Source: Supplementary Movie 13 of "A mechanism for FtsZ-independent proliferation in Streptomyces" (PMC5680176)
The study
The authors use time-lapse microscopy of wild-type and ftsZ-deleted Streptomyces, filamentous bacteria that grow from hyphal tips and branch, to examine how the mycelium is divided into compartments and how it responds to damage. FtsZ is the tubulin-like protein of the bacterial division machinery. Most of the work uses S. venezuelae.

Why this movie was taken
Other groups had reported membrane structures crossing the inside of Streptomyces hyphae, and a second species was filmed to look for them. This is wild-type S. coelicolor (strain M145), example 2 of 2, started from spores in TSB medium in a home-made agarose microfluidic device, whose narrow channels (about 1 µm) partly constrain hyphae. No lysozyme is mentioned. Single grey-scale fluorescence panel: FM5-95, a membrane dye (0.5 µg/ml). Images every 15 min, 37 frames; no clock or scale bar is printed.

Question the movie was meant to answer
What does membrane staining look like along the hyphae over time, do any internal membrane structures appear, and if so where, when and in what kind of hyphae?

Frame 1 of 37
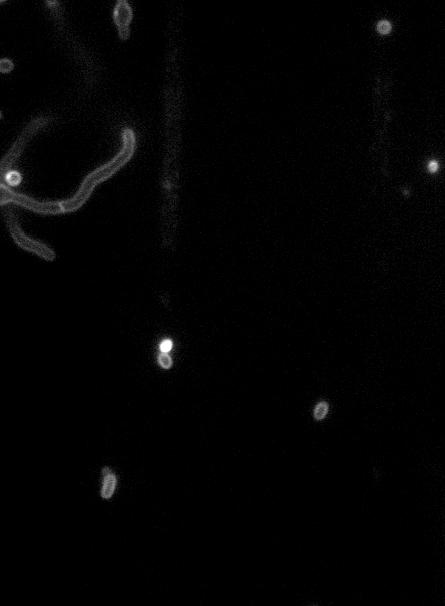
Streptomyces coelicolor is starting its life cycle here: spores germinate, send out germ tubes and become a branching mycelium. In Streptomyces, hyphae elongate only at their tips, where DivIVA-organised complexes insert new wall, and older regions are divided into multigenomic compartments by occasional FtsZ-dependent cross-walls that do not separate the cells. FM5-95 inserts into lipid membranes, so it outlines each cell and should also show any membrane crossing the cytoplasm. The question is whether membranes other than ordinary septa appear, and whether they arise in healthy growing hyphae or in stressed or damaged ones.

The population is out of step. One germling already has several curved hyphae, whose paired lateral membranes enclose a largely unstained cytoplasm up to a rounded tip. Its longest hypha carries one thin, complete transverse band, probably a vegetative cross-wall, although membrane dye alone cannot show whether wall material is present. I see no extended internal membrane network. Several spores are still simple membrane rings, while two others seem to be putting out short germ tubes. In one touching pair, one spore is a ring and its neighbour is intensely stained throughout, perhaps because its envelope is permeable and dye has reached internal lipid; whether either is viable is still unknown.

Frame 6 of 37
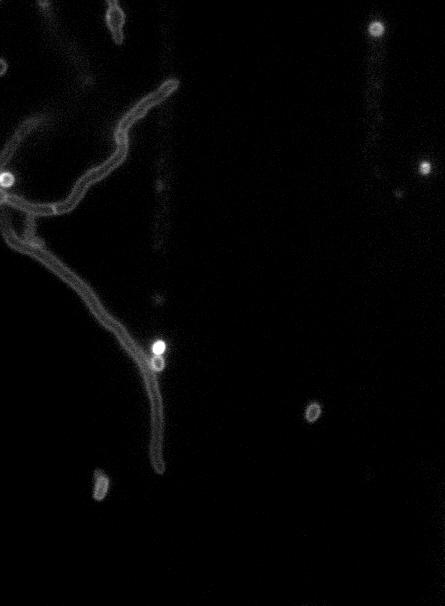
The established germling is growing at several independently active tips. Its lower hypha extends steadily, by roughly three to four hyphal widths per 15 min, and bends past the spore pair once it meets it. The upper hypha's tip barely advances at first, then resumes growth at an angle, leaving a kink and slight narrowing at its old end. The tip's growth machinery probably stalled, perhaps against the agarose, and was then reorganised or repositioned; membrane dye cannot distinguish these.

A side branch has meanwhile emerged behind the upper hypha's transverse band and grown to meet or overlap the lower hypha. That older region is therefore alive and can establish a new growth pole. The band itself stays fixed and complete, as expected of a vegetative cross-wall.

The lengthening hyphae show no clear new internal membranes. The spores, and the two apparent germlings noted earlier, have scarcely elongated, so their outgrowth is at best very slow.

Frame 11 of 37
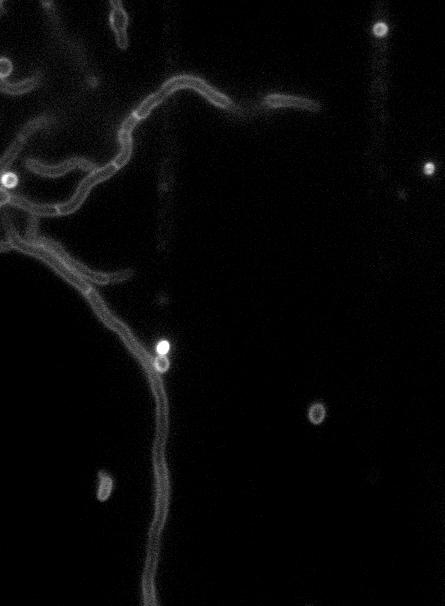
The mycelium is now dividing its older hyphae into compartments while its tips keep growing. In the upper hypha a second transverse band appears within one 15 min interval behind the kink, and a third, faint at first, forms beyond it about 30 min later. The lower hypha gains a band at about the same time as the second. All are thin, form well behind the tips and stay in place, so they are probably FtsZ-dependent cross-walls.

A branch emerges just behind the second band within about 15 min of the band's appearance and grows steadily back toward the older mycelium. The newly bounded compartment can therefore build a growth pole, though this does not show that the septum triggered it. The earlier side branch follows the lower hypha before diverging; the extra membrane lines there belong to neighbouring hyphae.

The upper tip passes out of focus and reappears farther on, so the gap is probably not a break. I still see no internal membranes other than these bands, and the spores remain almost unchanged.

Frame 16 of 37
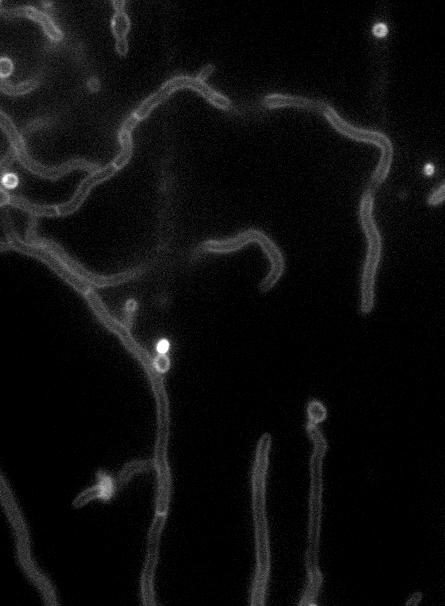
The mycelium is spreading by fast tip growth and by new poles along its older, septate hyphae. The upper hypha's tip advances steadily, about four widths per 15 min, turning sharply without slowing. Two hyphae enter side by side from outside the field, one at about the same pace and its thinner neighbour roughly 40% faster, so tips are not all running at one rate; others are arriving at the margins. The faster one reaches a spore that has just formed a small corner-like bulge, so the spore's apparent long germ tube is mainly that arriving hypha.

The lower hypha forms another probable cross-wall between two images, and within 15 min a branch emerges just behind it, repeating the earlier septum-then-branch sequence, still only a correlation. That branch runs into the small, slow germling and emerges on its far side. The germling's brighter, irregular staining could be overlapping membranes or altered permeability. The earlier side branch passes out of the focal plane, reappears and arcs downward, while another ends in a small ring and stops lengthening in view, perhaps because its tip turned out of that plane.

Actively growing hyphae still show only lateral membranes and thin transverse bands, with no extended internal structures.

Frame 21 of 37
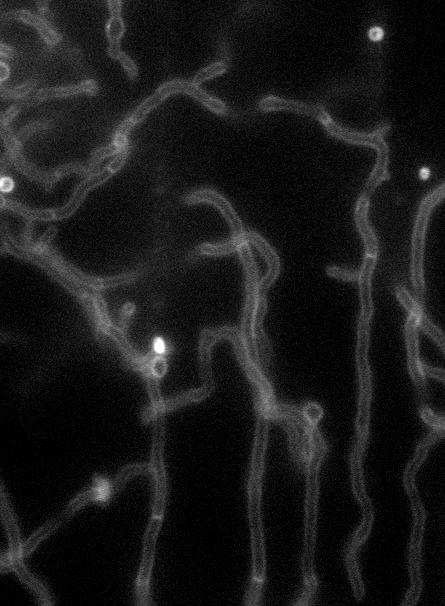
The mycelium is filling the space by tip growth, and tips that meet older hyphae keep going instead of stopping. The upper hypha still extends about four widths per 15 min. In the middle, two incoming hyphae and the descending branch run alongside one another, then separate; one incoming tip climbs past the descending branch and arches over, while another hypha crosses the lower hypha. The doubled lines and bright junctions there are most simply neighbouring envelopes overlapping, not internal membranes or demonstrated fusion. The lower hypha's branch continues beyond the slow germling at normal speed.

A germling near the upper hypha, almost static since the start, now resumes growth: after more than 4 h a new tip pushes out beside its old blunt end and lengthens at one to two widths per 15 min. Its long arrest was therefore a delay and not death. Most spores stay unchanged.

Compartmentation follows well behind the tips. One new band lies where the upper hypha changes plane and looks broad and oblique, as a tilted cross-wall would; the others are thin. In the upper hypha a branch bulges on the tip side of one band's site about 15 min before that band is visible, which weakens the septum-then-branch sequence; a visible cross-wall is not needed to start a growth pole. Two further small bulges nearby may be new poles. No extended internal membrane is evident in growing hyphae.

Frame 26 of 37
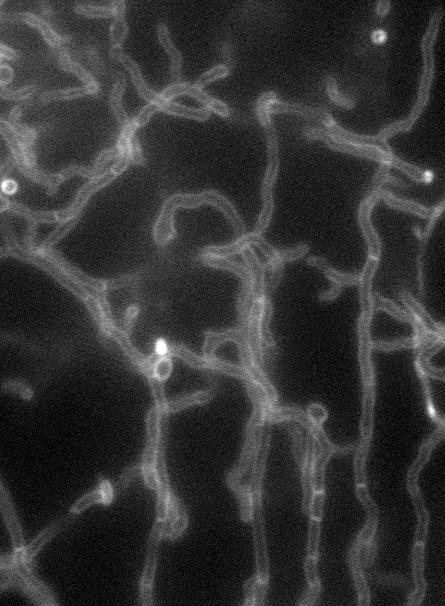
The mycelium is branching heavily along its older hyphae, and one hypha shows the first clear collapse. Several laterals from the upper hypha grow toward the arched hypha beside it. When the first reaches the arch, that hypha still has its full width; 15 min later much of it has shrunk to a strand little more than half as wide, with a bright, tapering streak farther along. It has probably lost turgor and cytoplasm, leaving its envelope to collapse and concentrate the dye. Contact might have ruptured it, but the timing shows only coincidence. Adjoining hyphae keep their width, so damage is local, though no sealing septum is resolved.

The incoming hypha that arched over in the middle also changes: its leading end hooks, slows and then stops, and within one interval its tip swells to about one and a half times the width of its shaft and stays swollen. Polar growth has probably failed there, leaving expansion or a weakened wall at the apex, although a turn toward the viewer could exaggerate the width.

Elsewhere growth goes on. The newly active germling's tube meets and crosses the upper hypha, and a middle-hypha branch extends three to four widths per 15 min to reach it. New thin bands keep appearing, including a closely spaced pair bounding a short compartment, probably cross-walls. Growing hyphae show no clear extended internal membranes beyond overlapping envelopes.

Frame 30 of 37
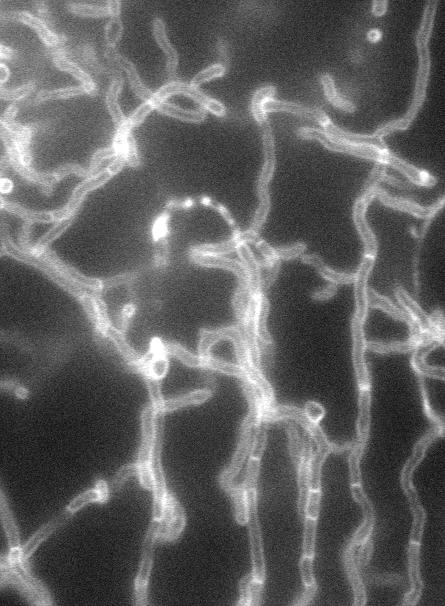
The mycelium stops extending abruptly, and the swollen, hooked end of one hypha collapses. Tips that advanced several widths per image hold their positions from the first image of this interval on, so the arrest is broad and nearly synchronous. The overall signal, background included, steps up at the same time; depletion, crowding, or light and dye stress could each explain the arrest. Cross-wall formation lags behind: a thin band appears in a middle hypha, so septation does not need ongoing tip extension nearby.

The hooked end is the leading part of an incoming hypha, already swollen and halted for over an hour. It keeps its lateral membranes through two more intervals; within the next 15 min it becomes a beaded strand with an intensely stained tip, and faint material appears beyond it. A weakened apex probably burst, losing turgor and contents while its membrane broke into clumps. The older part of the hypha stays wide, so damage is contained near where it crosses its neighbour, though overlap hides any sealing septum. The beads then persist, arguing against recovery.

A different accumulation forms in an intact hypha. Along the upper hypha's long straight stretch, a diffuse brightening becomes, by the third image, a transverse patch about twice as thick along the axis as an ordinary band and carrying roughly twice the excess dye. Both sides keep their width. It could be membrane gathered at a septum, two close partitions or a tilted one.

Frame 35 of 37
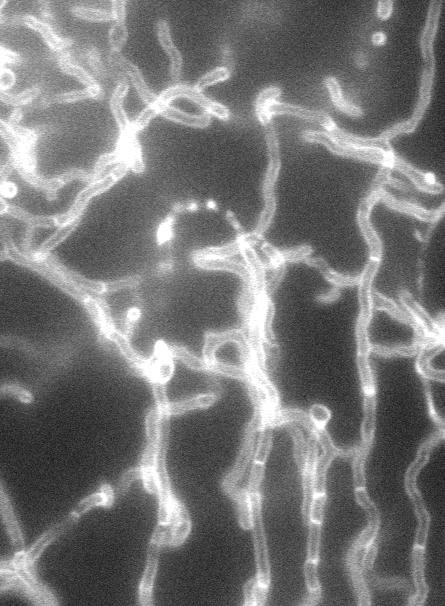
The mycelium remains arrested: tips keep their positions relative to neighbouring hyphae for over an hour, and no clear new branches emerge. Most hyphae still hold their width and paired lateral membranes, so arrest has not meant general collapse, although envelope shape alone cannot show that they are metabolically active.

The collapsed hooked end keeps deteriorating. Its beads stay in place while the strand between them thins and opens into gaps; of the faint material beyond it, the part nearest the tip fades while a farther clump remains. This is what passive breakup of leftover membrane would look like, and the rest of that hypha still stays wide.

The thick septal patch in the upper hypha's long stretch persists in place. It gains brightness only about as much as the hypha around it, so it is not clearly recruiting more membrane, and its centre is now too bright to judge. The thin bands above and below it stay thin, so overall brightening does not explain its thickness. Extra membrane beside a septum, a second septum or a tilt all remain possible.

In the branch beyond the slow germling, the rounded end of one compartment appears to pull back from its terminal band by the end of this interval, leaving the band isolated. That could be local shrinkage away from a cross-wall, or a slight change of focal plane. I see no extended internal membrane in the intact hyphae.

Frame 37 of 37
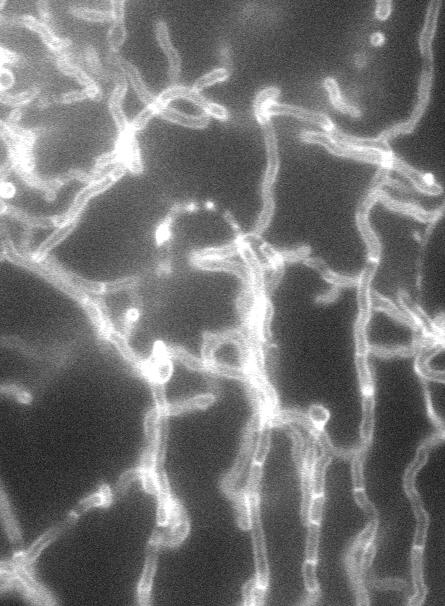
The mycelium stays arrested over this final half hour: hyphae keep their tips, widths and cross-wall positions, with no clear new branches or collapses. The long rise in overall staining has levelled off and even dips slightly, with the background doing the same, so dye uptake or illumination has reached a plateau and no new membrane is indicated.

The late structures behave as stable endpoints. The intense patch at the septum in the upper hypha's long stretch persists beside bands that stay thin, so the local accumulation is lasting. It may be membrane added beside a cross-wall, a closely placed second partition or a tilted one; a wall stain would be needed to tell. The hooked end's beads neither spread nor rejoin, as expected of inert remnants, and the rest of that hypha remains wide. Beyond the slow germling, the band stays separate from the compartment end that had pulled back.

Across the movie, then, growing hyphae show essentially only envelopes and probable cross-walls. Unusual membrane appears late, in one intact hypha around the time extension stops and in collapsing ones. Ageing, crowding, dye or light stress could each contribute, and crowded overlaps could still hide internal membranes.

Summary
*S. coelicolor* builds its mycelium by extending hyphal tips and placing new growth poles along older hyphae, while transverse bands, probably FtsZ-dependent cross-walls, divide the regions behind the tips. The population starts out of step (0 h): one germling already has several hyphae and a band, while several spores stay nearly unchanged and another germling waits until about 4.5 h before it grows. Until about 6.25 h most tips advance three to four hyphal widths per 15 min, some faster, turning at obstacles and passing older hyphae. New bands form well behind them from 1.5 h, and branches often emerge nearby. At about 5.5 h one leading end hooks, stops and swells; by 6 h an arched hypha has collapsed to a thin strand. After 6.25 h extension stops almost at once, as overall staining steps up, and at 7 h the swollen end collapses into membrane beads, probably after losing turgor. Septation continues briefly. Until 9 h most hyphae keep their width, so arrest is not general collapse. Depletion, crowding, dye or light stress could each explain it.

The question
The movie answers this partly. FM5-95 outlines the lateral envelope and complete transverse bands far behind tips; growing hyphae show no clear extended internal membrane (frames 1, 11 and 21). One broad, oblique band (from frame 18) lies where a hypha changes plane and is most simply a tilted septum. Unusual membrane appears late. Collapsing hyphae form streaks and beads (frames 25–37), probably remnants rather than organised partitions. In one intact hypha a septal patch about twice as thick as ordinary bands forms by frame 28, just after extension stops, and persists to frame 37 with no further clear gain over its surroundings. It is the best candidate for extra internal membrane, but a second septum or tilt would look similar. In the companion movie of this strain, a thin septum became a thick, bright patch in the same 15 min that the end beyond it collapsed, so stress or injury is a plausible trigger. Earlier work on fixed or frozen young hyphae reported FtsZ-independent cross-membranes and membrane assemblies [PMC4990651, PMC4909990]; overlaps, a single focal plane and no wall stain mean that small ones could be missed here.

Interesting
1. Branching does not need a visible cross-wall. One branch bulged on the tip side of a site about 15 min before its band appeared (frames 20–21), although two others followed bands. Poles and septa may share a positional cue. Confidence is moderate for the order and low for the cause. Test: film DivIVA and FtsZ fusions every 1–2 min, and compare branch sites in an *ftsZ* mutant.

2. Septation outlasts extension: tips arrested after frame 26, yet a new band and the thick patch appeared at frames 27–28. Division may finish on existing resources, or tip arrest may favour it. Confidence is moderate, since some bands may merely have brightened. Test: label FtsZ and new wall, then vary medium flow, light and dye separately.

3. Tip failure comes before collapse, and collapse stays local. The hooked end stopped and swelled at frame 23, about 75 min before its last intact image (frame 28), and the rest of that hypha stayed wide for 2 h (frames 29–37). A swollen end also preceded collapse in the companion movie. The apical wall may weaken when polar growth fails, and a pre-existing cross-wall or a rapidly formed plug could seal the rest. Confidence is high for the order, good for containment and low for mechanism. Test: laser-cut wild-type and *ftsZ*-deleted hyphae carrying cytoplasmic GFP, with membrane and wall stains.

